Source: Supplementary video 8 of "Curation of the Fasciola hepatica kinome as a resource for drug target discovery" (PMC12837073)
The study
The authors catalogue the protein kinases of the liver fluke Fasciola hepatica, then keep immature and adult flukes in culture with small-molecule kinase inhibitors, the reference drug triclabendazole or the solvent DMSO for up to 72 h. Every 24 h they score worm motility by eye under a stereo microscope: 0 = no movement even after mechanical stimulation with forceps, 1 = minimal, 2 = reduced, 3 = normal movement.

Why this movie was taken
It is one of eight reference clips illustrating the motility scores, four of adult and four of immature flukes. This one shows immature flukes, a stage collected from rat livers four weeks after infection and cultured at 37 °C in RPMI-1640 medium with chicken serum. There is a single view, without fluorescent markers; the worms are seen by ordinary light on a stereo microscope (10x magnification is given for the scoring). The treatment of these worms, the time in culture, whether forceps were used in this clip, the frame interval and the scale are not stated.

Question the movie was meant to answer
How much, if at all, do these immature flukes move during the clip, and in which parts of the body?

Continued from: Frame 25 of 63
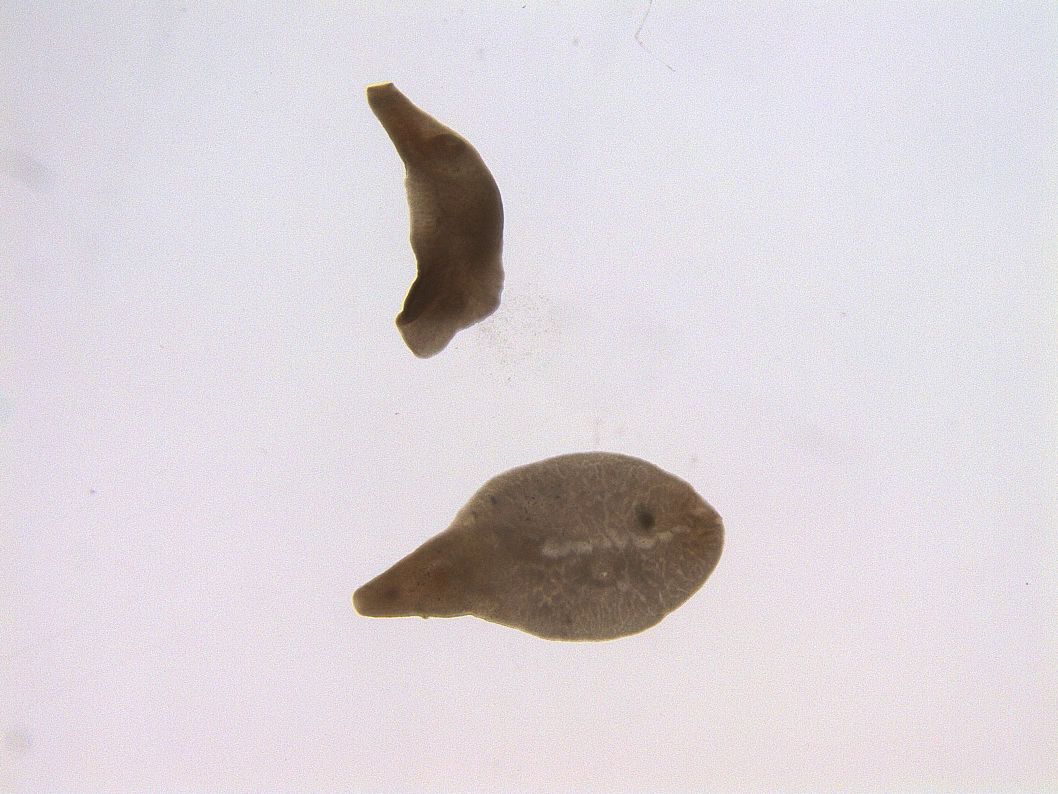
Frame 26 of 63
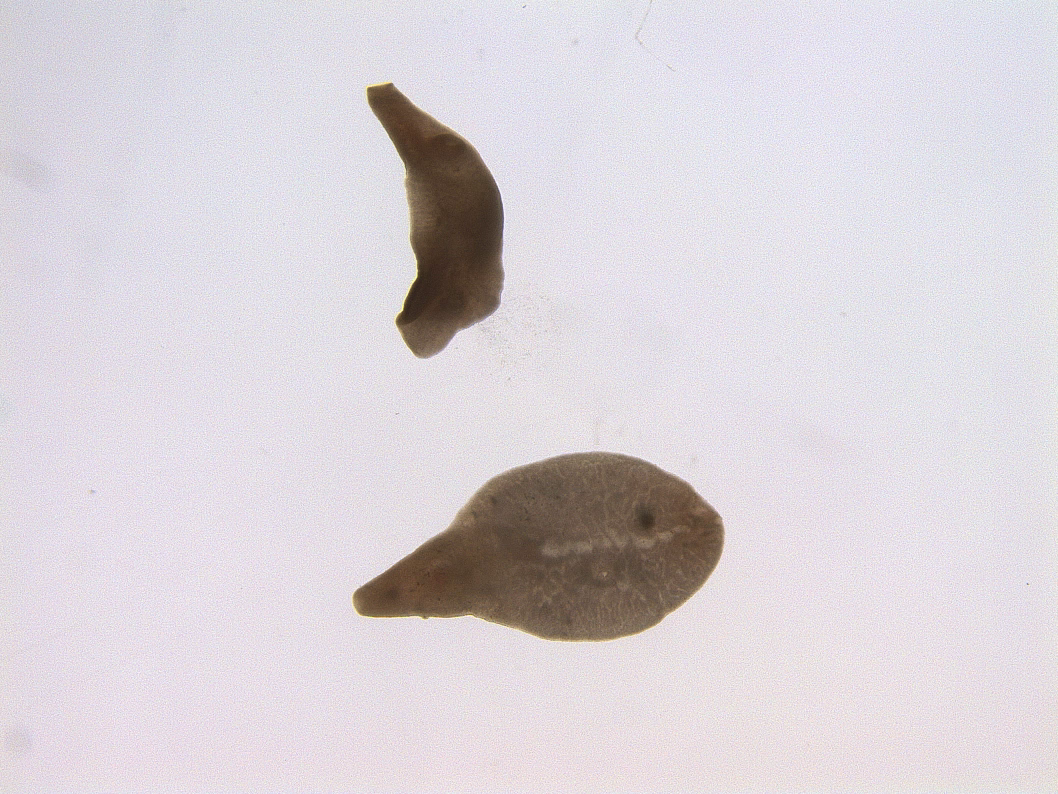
Neither fluke moves over this single frame step. The cones, the lower worm's margins and dark spot, and the upper worm's bend and folded rear all stay in place, so neither animal's body-wall muscle visibly shortens or relaxes. The rounded structure at the base of the upper worm's cone, probably the ventral sucker, keeps its outline. Fine detail softens slightly in both worms at once without displacing any edge, which is image quality rather than a sucker relaxing or channels emptying.

One more still step fits strongly reduced or absent spontaneous movement but barely strengthens it, since the step may be very short. Neither worm has been visibly touched, so its capacity to respond is still unknown.

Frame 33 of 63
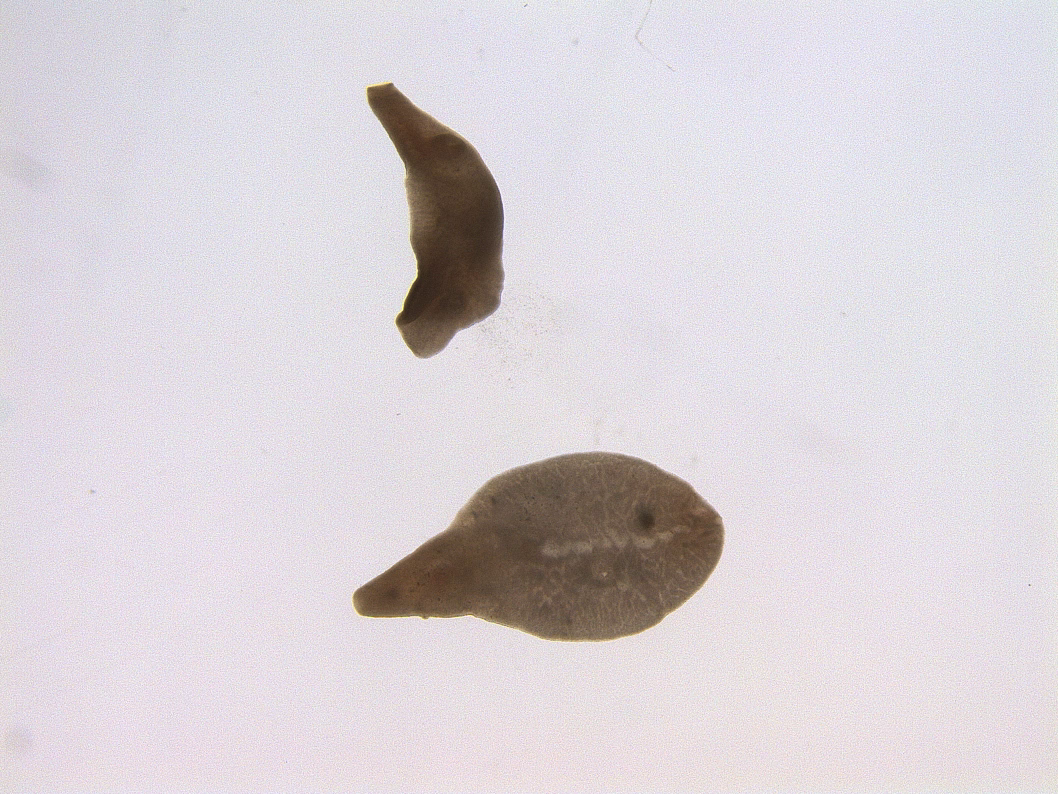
Neither fluke moves visibly over these seven frames, and no contraction comes and goes within them. Both cones, the lower worm's margins, dark spot and midline streak, and the upper worm's bend and folded rear keep their shapes. The body-wall muscle therefore produces no visible movement in any region of either animal, now past the halfway point of the clip. The granules beside the upper worm and free particles in the medium go on drifting, so time is passing while the bodies rest.

The bodies also keep their size, to within about 0.1% of their area, and their smooth borders. The syncytial tegument is the fluke's barrier to the medium, and its failure could let the tissue swell, blister or shed surface, but none of that is visible here. This only rules out obvious damage developing during the interval, since fine tegument injury would not be resolved and slower change could be missed. Strongly reduced or absent spontaneous movement remains the best reading. Without visible touch, minimal activity (score 1) and complete immobility (score 0) still cannot be told apart.

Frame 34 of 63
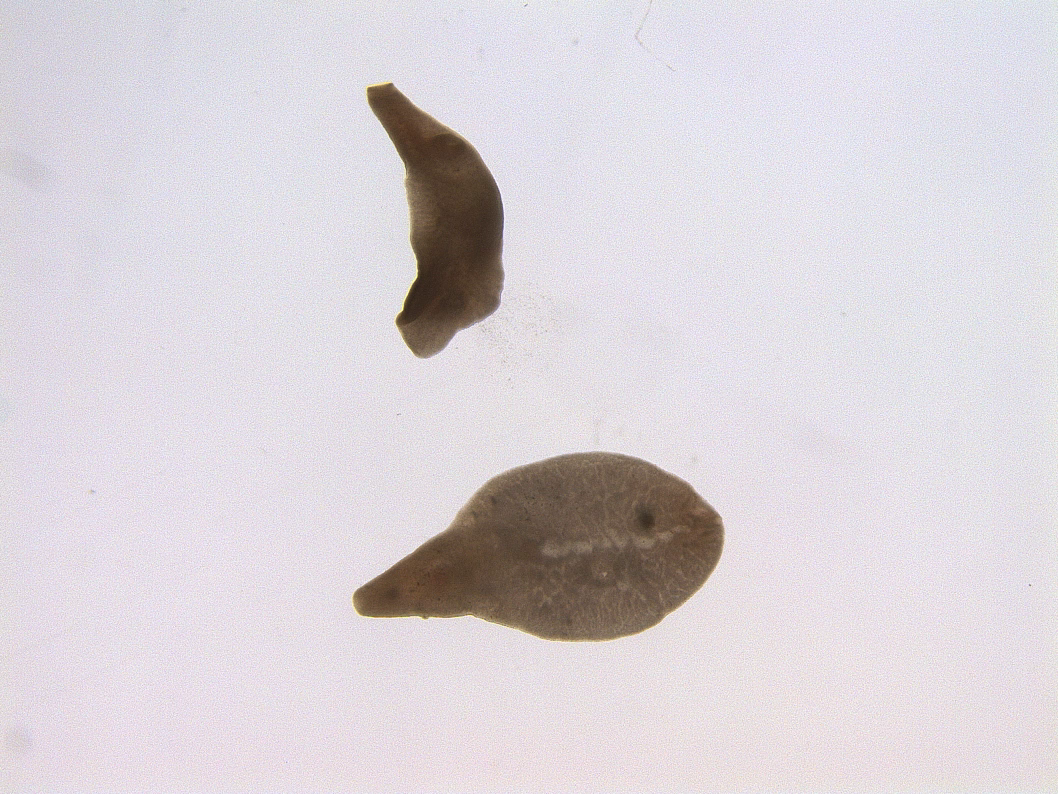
Neither fluke moves over this single frame step. The upper worm's squared cone tip, the notch on its concave side and its folded rear keep their outlines, and the lower worm's cone, margins, dark spot and midline streak stay in register, so no body-wall muscle visibly shortens or relaxes in either animal. The ridges along the upper worm's concave side keep the same spacing and contrast, so the longitudinal muscle, which would wrinkle the wall further if it shortened, is not visibly tightening or slackening there.

One more still step barely strengthens the case for strongly reduced or absent spontaneous movement, since it may be very short. No forceps have entered the view, so whether either worm can still respond to touch remains open.

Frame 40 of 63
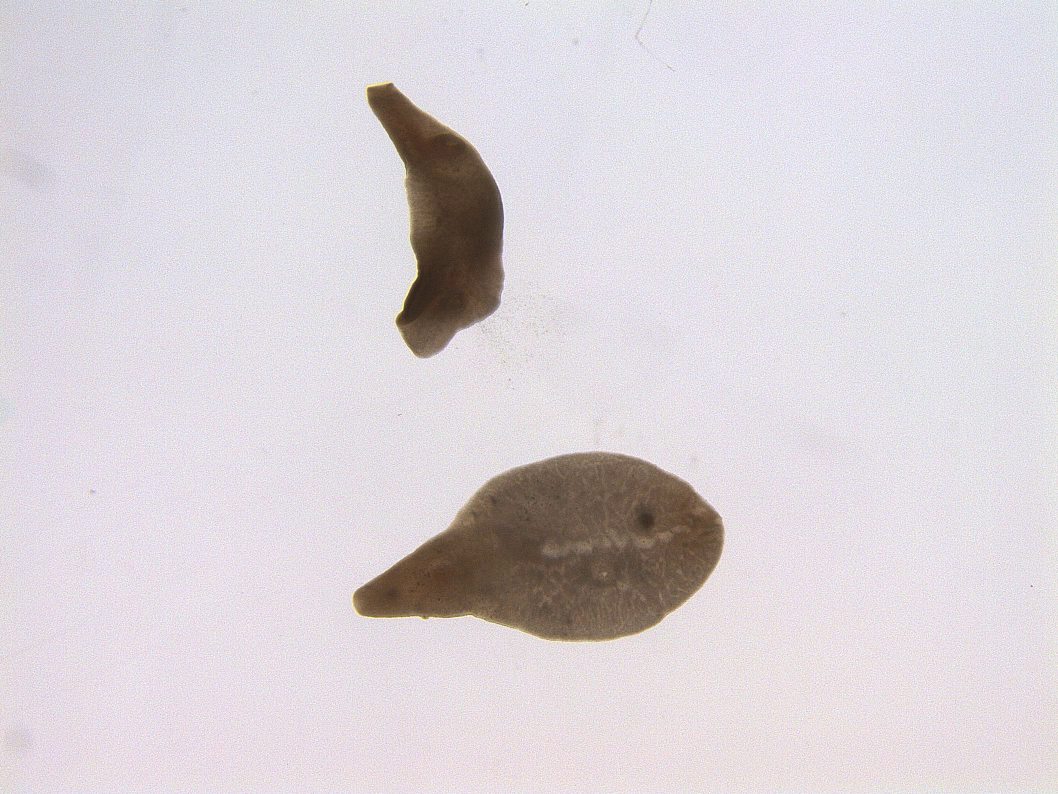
Neither fluke moves visibly over these six frames, and no contraction comes and goes within them. The cones, the lower worm's margins, dark spot and midline streak, and the upper worm's notch, bend and folded rear keep their shapes, so the body-wall muscle produces no visible shortening, lengthening or bending in any region of either animal.

The upper worm's folded hind margin does not visibly open or tighten. Its hind tip only continues the same even creep toward the body, by about 0.05% of body length here. Relaxing muscle would probably let a thin fold like this spread at least a little, so any tone holding it must be nearly steady. Alternatively, the tissue may have set passively in that shape, and the frames cannot separate the two.

With almost two thirds of the clip past, visible spontaneous movement remains absent in both worms. No forceps have appeared, so their ability to respond to touch is still untested, and the cause of the stillness remains unknown.

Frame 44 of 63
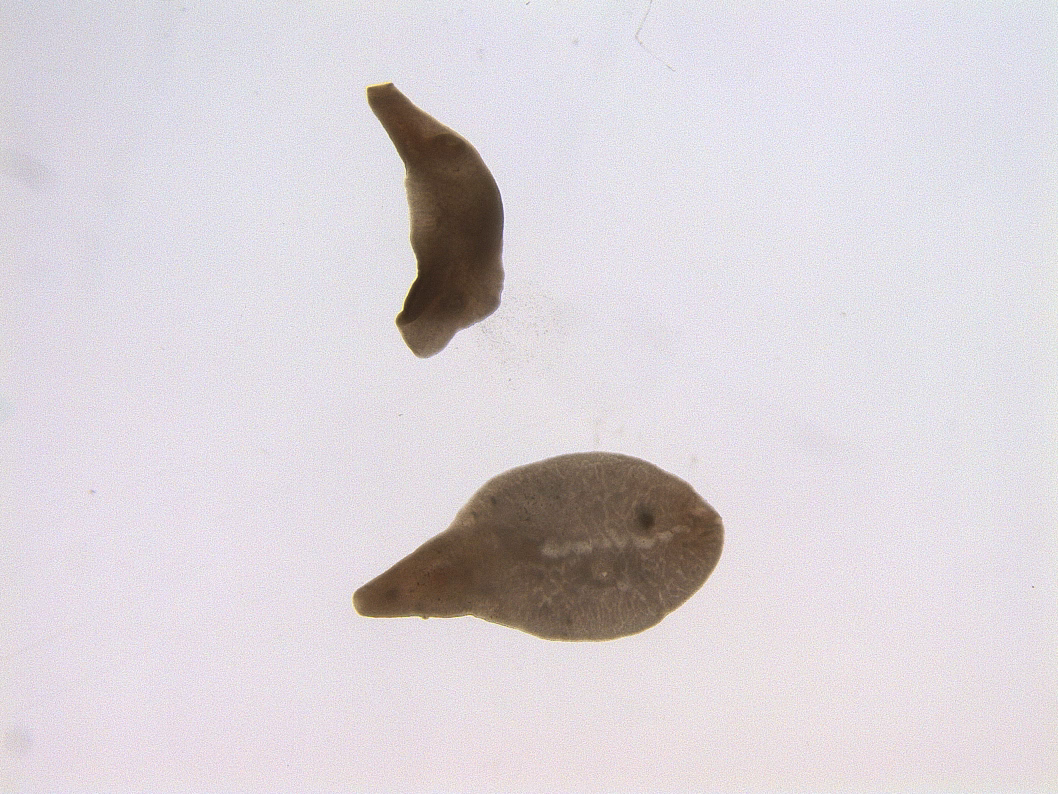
Neither fluke moves visibly over these four frames, and no brief contraction comes and goes within them. The cones, the lower worm's margins, dark spot and midline streak, and the upper worm's bend and folded rear keep their shapes, so the body-wall muscle produces no visible shortening, lengthening or bending in either animal. The granules beside the upper worm keep drifting slowly outward, as free particles elsewhere do, without a burst that would suggest a body stirring the fluid or expelling more.

Neither worm visibly slides or rotates as a whole, although the medium around them is moving gently. That does not show active attachment: a ventral sucker gripping the dish could hold a fluke in place, but a limp worm resting under its own weight in such slow flow would probably stay put just as well. Spontaneous movement therefore remains absent to the eye, and with no forceps in view, the response to touch that separates score 0 from score 1 is still untested.

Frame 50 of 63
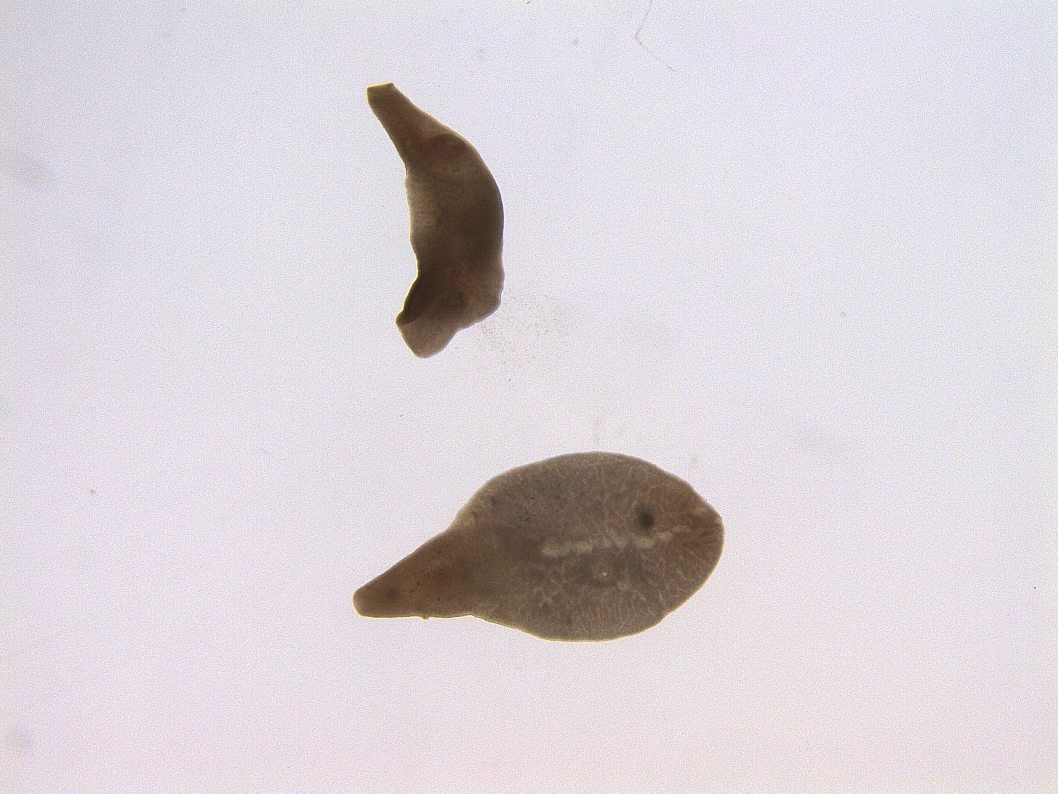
Neither fluke moves visibly over these six frames, and no contraction comes and goes within them. The cones, the lower worm's margins, dark spot and midline streak, and the upper worm's notch, bend and folded rear keep their shapes, so the body-wall muscle causes no visible change in any region of either animal. The granules beside the upper worm drift a little further outward, but their amount does not grow, so there is no sign of fresh release driven by a contracting body wall or gut.

In other work, serotonin is considered the main excitatory transmitter of flatworms, and acetylcholine inhibits muscle in *Fasciola* (PMC6114109), so stillness can arise from altered nerve signalling as well as from failure of the muscle itself or its energy supply. These frames cannot tell which applies. Spontaneous movement remains absent to the eye with about four fifths of the clip past, and no forceps have yet tested a response to touch.

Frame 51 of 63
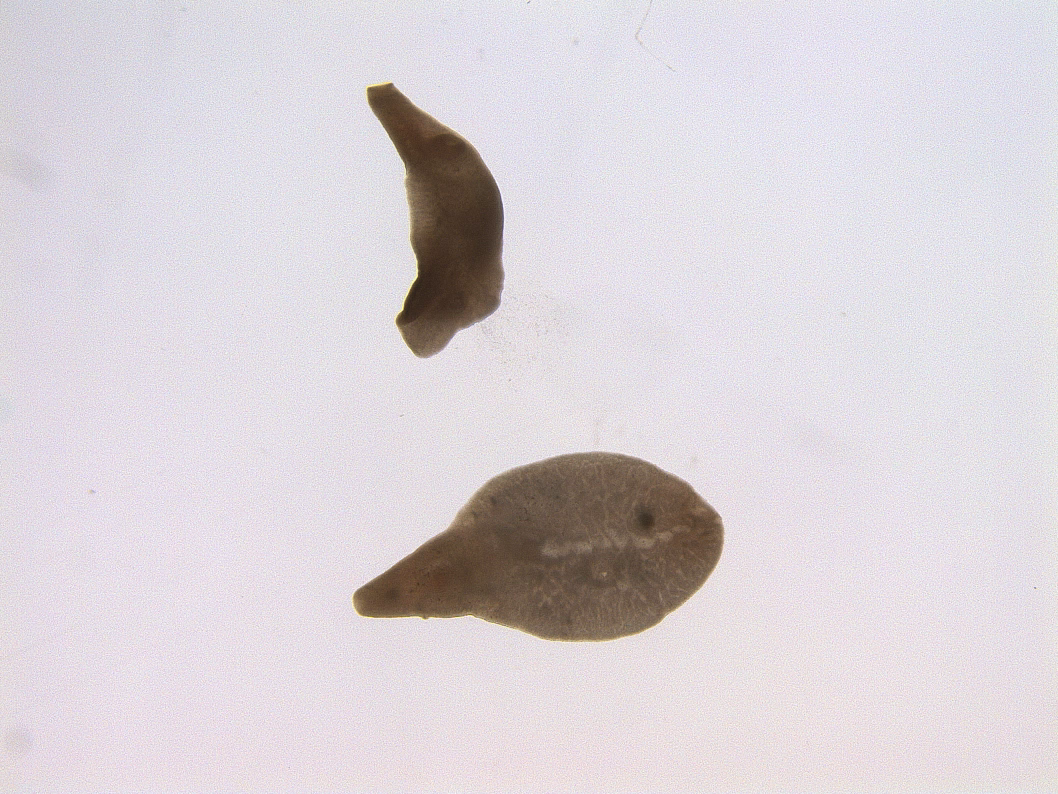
Neither fluke moves over this single frame step. The cones, the lower worm's thin lateral margin, dark spot and midline streak, and the upper worm's notch, bend and folded rear all stay in register, so no body-wall muscle visibly shortens or relaxes in either animal. Both worms look slightly smoother inside but no paler, and no edge or channel shifts, so this reflects image quality rather than tissue thinning or gut contents moving.

One more still step, possibly a very short one, barely strengthens the case for absent spontaneous movement at this resolution. No forceps have touched either worm in view, so whether their muscle could still answer a stimulus remains open.

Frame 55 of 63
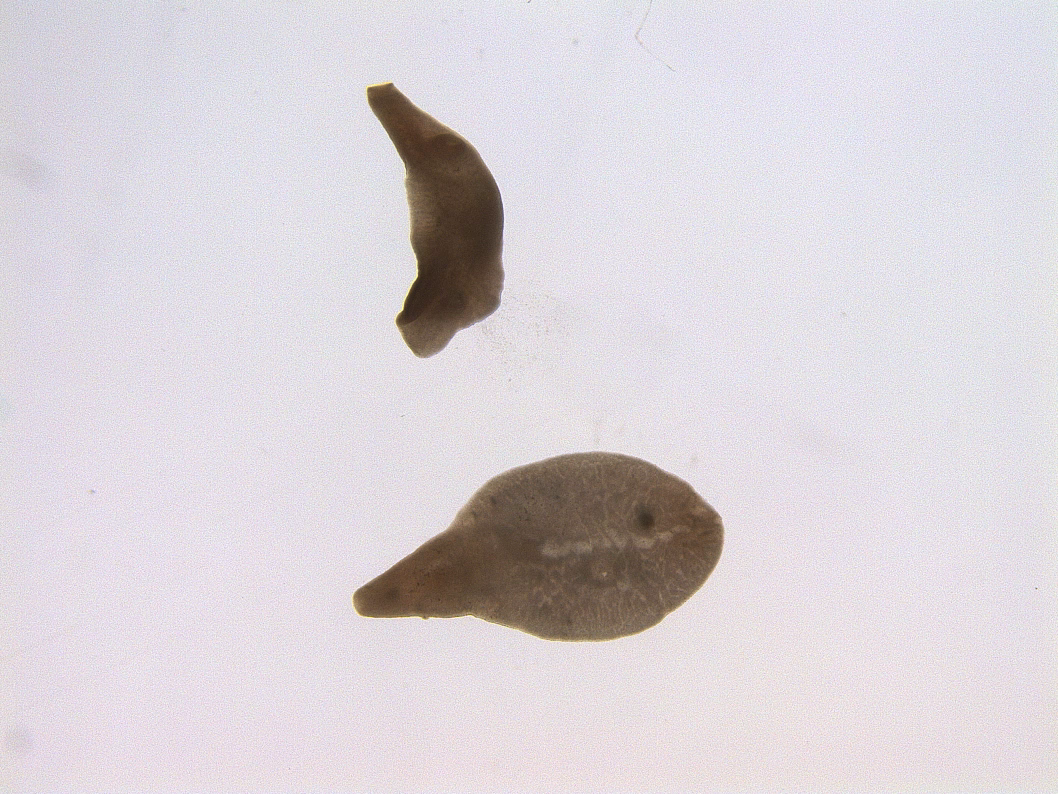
Neither fluke moves over these four frames, and no contraction comes and goes within them. The cones, the lower worm's margins, dark spot and midline streak, and the upper worm's notch, bend and folded rear stay in register, so the body-wall muscle produces no visible change of shape in any region of either animal. The lower worm's fine branches and the upper worm's ridges look crisper again without shifting, which is image sharpness rather than channels filling or muscle tightening.

Spontaneous movement therefore remains absent at this resolution with nearly seven eighths of the clip past. This rules out visible movement in the sampled frames, not life: cells can stay metabolically active in a worm whose muscle is silent, and motility alone does not report that. No forceps have touched either worm in view, so score 0 and score 1 still cannot be told apart.

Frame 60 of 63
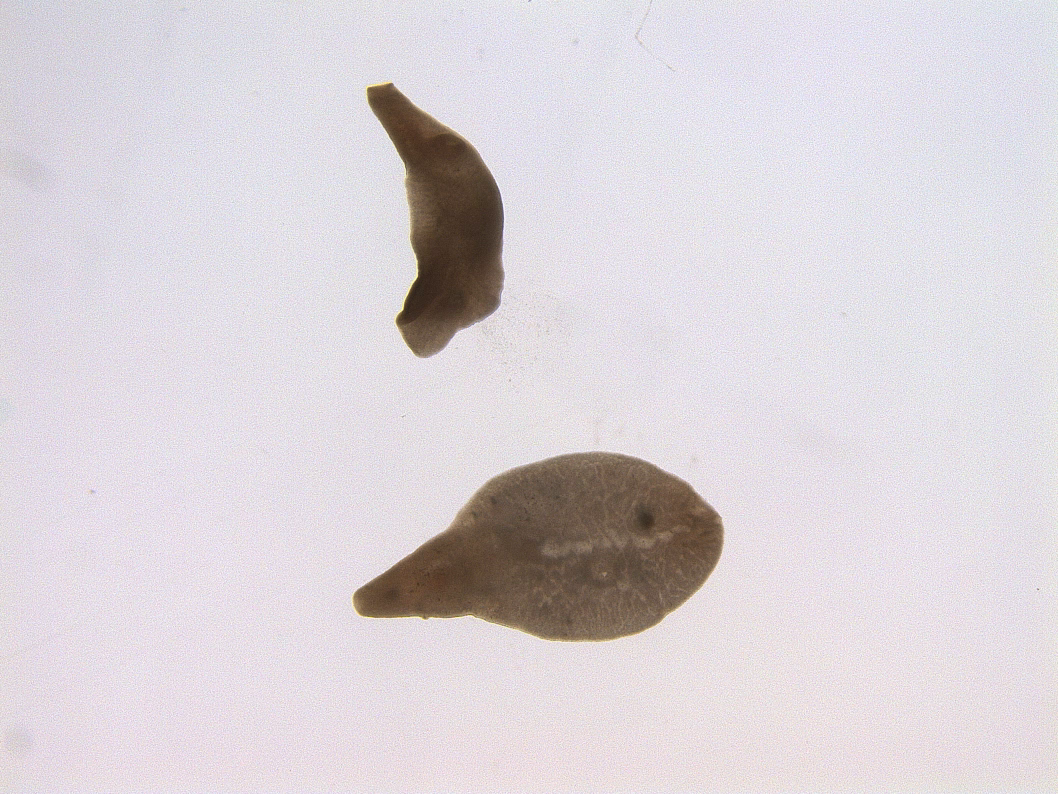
Neither fluke moves visibly over these five frames, and no contraction comes and goes within them. The cones, the lower worm's margins, dark spot and midline streak, and the upper worm's notch, bend and folded rear keep their shapes, so the body-wall muscle visibly changes neither animal's form in any region, from the anterior cone to the hind tip.

With only three frames left, both worms have stayed still to the eye throughout. The other three immature clips of the set are captioned as score 3, score 2 (beside one worm at 3) and score 1, and the score 1 clip shows sporadic movements of the anterior end that are absent here. This clip therefore most likely illustrates score 0. That inference rests on how the set was assembled: no forceps have touched either worm in view, and stimulation may have been done before the clip. Whether the muscle is paralysed, cut off from nerve drive, or dead remains unresolved.

